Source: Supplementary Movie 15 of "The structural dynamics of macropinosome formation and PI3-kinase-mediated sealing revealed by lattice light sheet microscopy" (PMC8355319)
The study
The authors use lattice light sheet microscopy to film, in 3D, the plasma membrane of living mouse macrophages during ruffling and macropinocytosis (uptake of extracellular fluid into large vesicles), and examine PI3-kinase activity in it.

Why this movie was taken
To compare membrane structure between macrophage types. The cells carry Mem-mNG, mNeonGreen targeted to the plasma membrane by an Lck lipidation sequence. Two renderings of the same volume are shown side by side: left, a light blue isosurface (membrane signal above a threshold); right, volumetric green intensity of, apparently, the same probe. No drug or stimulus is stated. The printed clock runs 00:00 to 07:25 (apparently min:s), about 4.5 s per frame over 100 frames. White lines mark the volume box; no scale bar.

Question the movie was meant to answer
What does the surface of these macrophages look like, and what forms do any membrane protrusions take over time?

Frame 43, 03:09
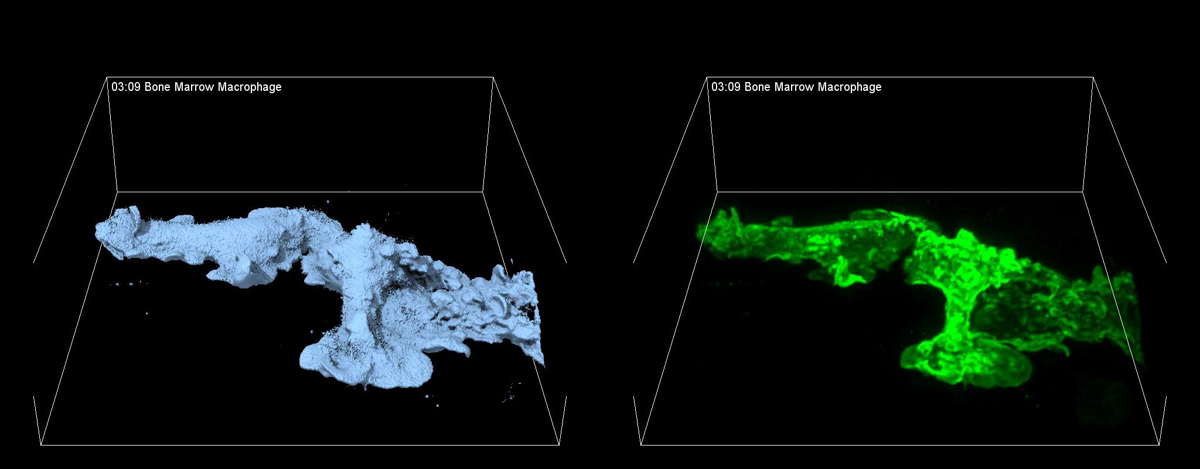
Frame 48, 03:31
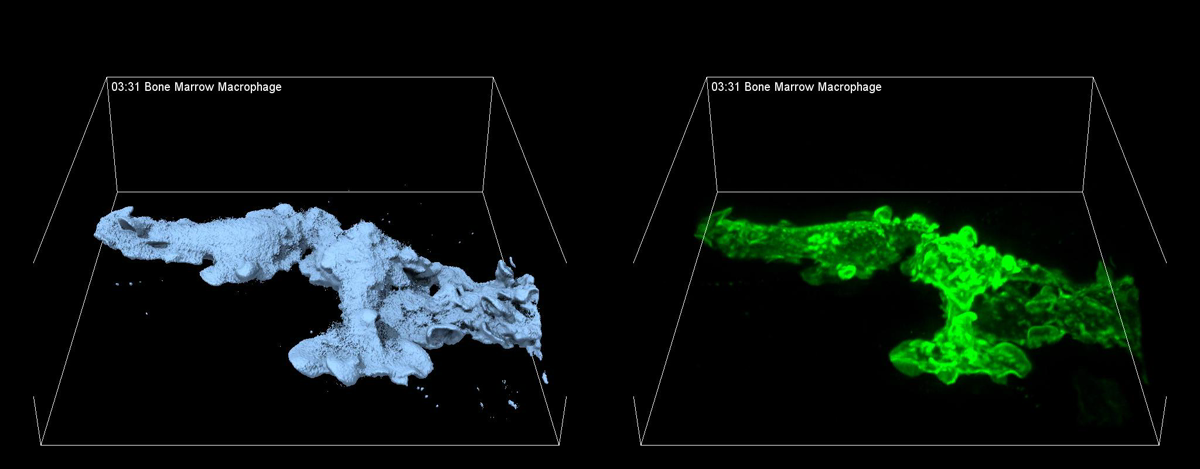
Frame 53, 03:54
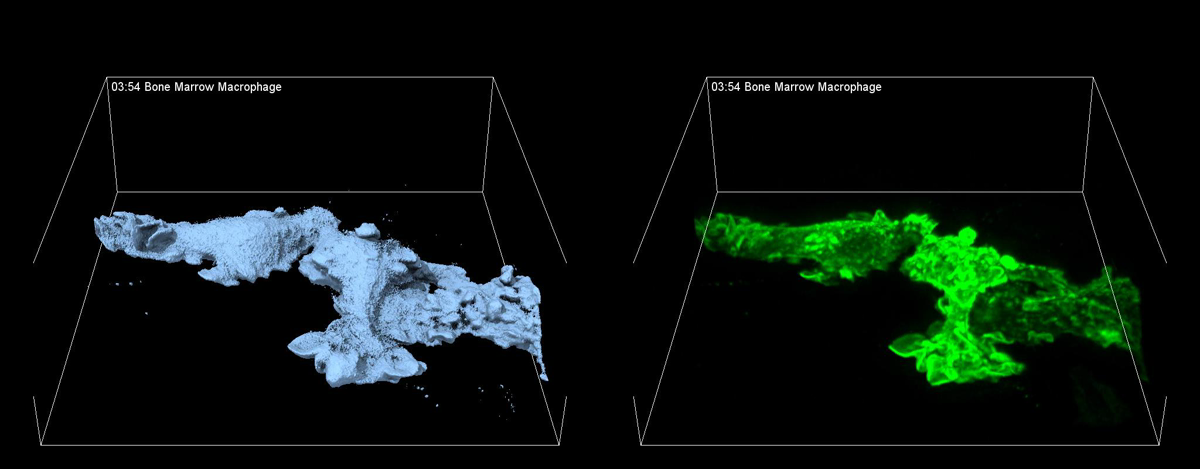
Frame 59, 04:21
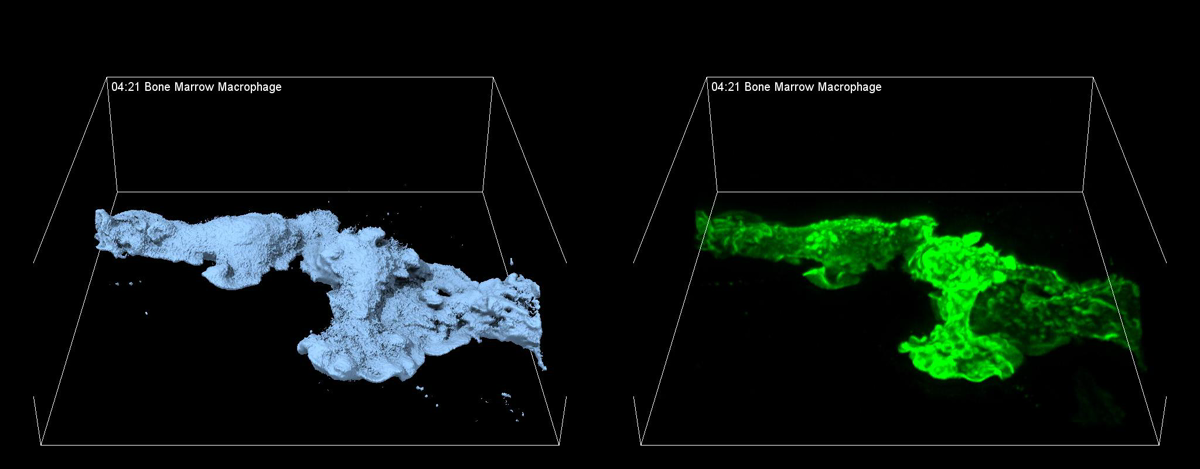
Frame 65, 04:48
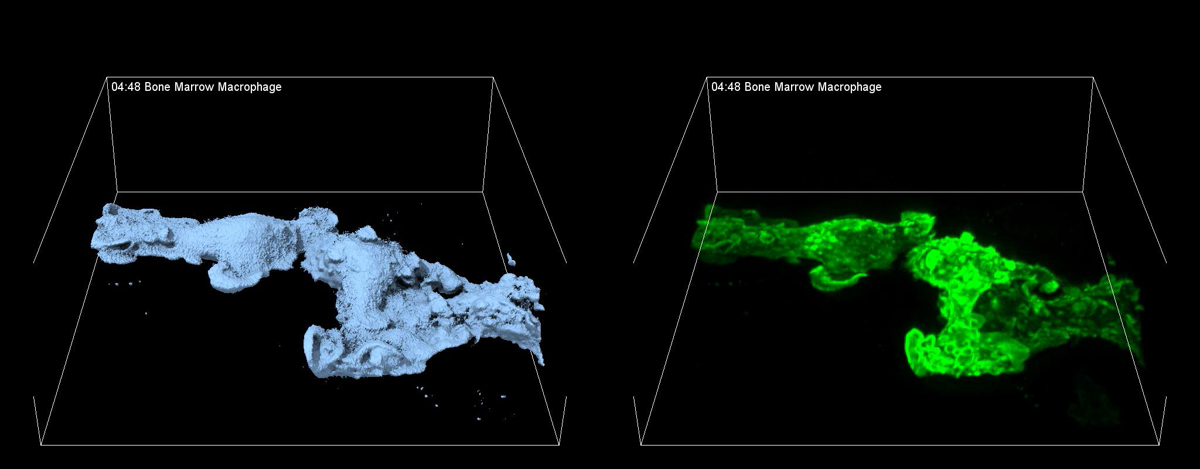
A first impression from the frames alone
Flat spreading edges repeatedly turn into cups within about 20-30 seconds. Seen: the dimmer cell's flat lip curls into an open rimmed cup by frames 48-49. Its later smooth apron (frames 77-80) becomes a rimmed hollow by frame 83. The bright foot fans out by frame 59 and carries two cups by frame 65. Three conversions in two cells suggest that a spreading edge can itself be a cup precursor, not only a separate structure. Known: lamellipodia and ruffles both use Rac-driven branched actin. Inference: local loss of adhesion, or actin redirected upward, lifts the sheet, and the lifted sheet then curves.

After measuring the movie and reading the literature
Some flat macrophage edges roll up into cups
In one movie of mouse macrophages, 3 of 6 hand-picked cups formed when the flat border of the cell itself lifted and curled within about 10 to 30 seconds, 2 rose behind the border and 1 was ambiguous; lift-and-curl ruffling is already described in print.

Macrophages push thin flat sheets along the glass and also raise upright ruffles that can fold into drinking cups. The first reader proposed that flat edges here repeatedly turn into cups within 20-30 s, so a spreading edge can be a cup precursor.

The evidence against comes first. Across the whole front, edge advance did not predict later hollows (r 0.03-0.06; peak-triggered p=0.80), and shading was greatest at the advance peak rather than after it. That test was not shown to recover the visible cases, so it is weak. Two of the six events I followed contradict the edge route. The central cup on the bright foot is an arch rising behind a front edge that moves about two pixels while the shaded part grows from 10% to 46% (11). On the left cell a slit opens behind a lobe that is still extended (9, 12). A third, the reader's first lip, is ambiguous: it was already overhanging at frame 43, was last a plain shelf near frame 40, and shows two layers at frame 47 (12).

Three of six events do fit. The dimmer cell's apron spreads until frame 78, then its own outline turns up and encloses a hollow by frames 82-84 as the front withdraws (3, 5, 11). A flap at the right border, cut by the volume edge, does the same at frames 78-84, with only weak support from the shading measure (11, 12). The left lobe of the foot rolls its edge into a rim within about 13-18 s (2, 5). The movie is continuous and steadily exposed (4), and the rims appear in both renderings (5, 12). These events were chosen by hand and judged unblinded, so 3 of 6 is not a rate.

One of three other movies shows a similar event, an untreated fetal liver macrophage (33). In another the main cup is dorsal (35), and RAW cells in the stretch viewed did not show it (34).

The best explanation of the three is ordinary peripheral ruffling. Lost adhesion or redirected actin is untested, because only membrane was labelled; edge height and sealing could not be measured.

The paper describes 'tidal wave' sheets that curl back, lamellar ruffles in these cells and circular ruffles starting at cell margins (7, 8). Its figure of this experiment is one still, Supplementary Fig. 3b (21). I did not open the main figures or read the Methods. A review already states that ruffles arise when a lamellipodium lifts off and can morph into cups (29). The finding is real in part and known in kind; only the timing and mixture of origins in this movie remain.

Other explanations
(1) Dorsal fold behind an edge that stays or retracts: best account of B-centre and E (2 of 6) [11, 12]; about 40% for A, 10-15% for C, D and B-left, where the outline itself is seen to turn into the rim.
(2) Chance overlap of independent edge and ruffle activity: not excluded across the movie (p=0.80, r 0.03-0.06) [20, 25]; against it, C and D are continuous frame by frame [5, 12]. About 20% as a full account.
(3) Rendering artefact: the opaque isosurface hides undersides and there is one viewing angle; but rims and rings appear in the intensity panel without a brightness jump [4, 5, 12]. About 3% overall; the hole at f56-58 in A may be a threshold effect.
(4) Contact between neighbouring cells: foot and apron adjoin in C; D is at a free but clipped border. About 10% for C. Not tested.

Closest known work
Nearest opened: PMC10212538 (CYRI review, passages read [29]): ruffles occur when a lamellipodium lifts off the substratum and can morph into cup-shaped structures. Same sequence, stated generally; it leaves only the example in untreated bone marrow macrophages, its timing, and the mix of origins (3 edge, 2 dorsal, 1 ambiguous).
PMC8355319 (source, opened [6-8, 16]): sheets curl back into macropinosomes, circular ruffles start at cell margins; does not follow flat edges in this movie.
PMC7616836 (passages read [37]): Dictyostelium cup shaping by a PIP3 domain ringed by actin; different cell and origin.
PMC2966440 (abstract only [22]): ruffles fold back onto the membrane to form macropinosomes.
PMC7614961 and PMC5154761 (abstracts only [36, 24]): Dictyostelium cups around PIP3 domains.
PMC6219714 and PMC3507227: not available [38, 39], so the macrophage ruffle literature is only partly checked.

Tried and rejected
Splice, bleaching and saturation: rejected as causes [4]. First intensity crops used a wrong panel offset (617 px); the correct one is 600 [5, 11]. Movie-wide lagged correlation and peak-triggered average: no coupling after edge advance; the metric also counts dorsal folds and resting shadows and was not validated on the visible events [20, 25]. Treating both foot cups as one kind: rejected [11]. Front y was undefined in most frames for D and from f64 for B-left (empty columns), so those rest on shading and eye. Not done: blinded census, sealing test in Movie 14 (which carries AktPH), Methods, edge height.

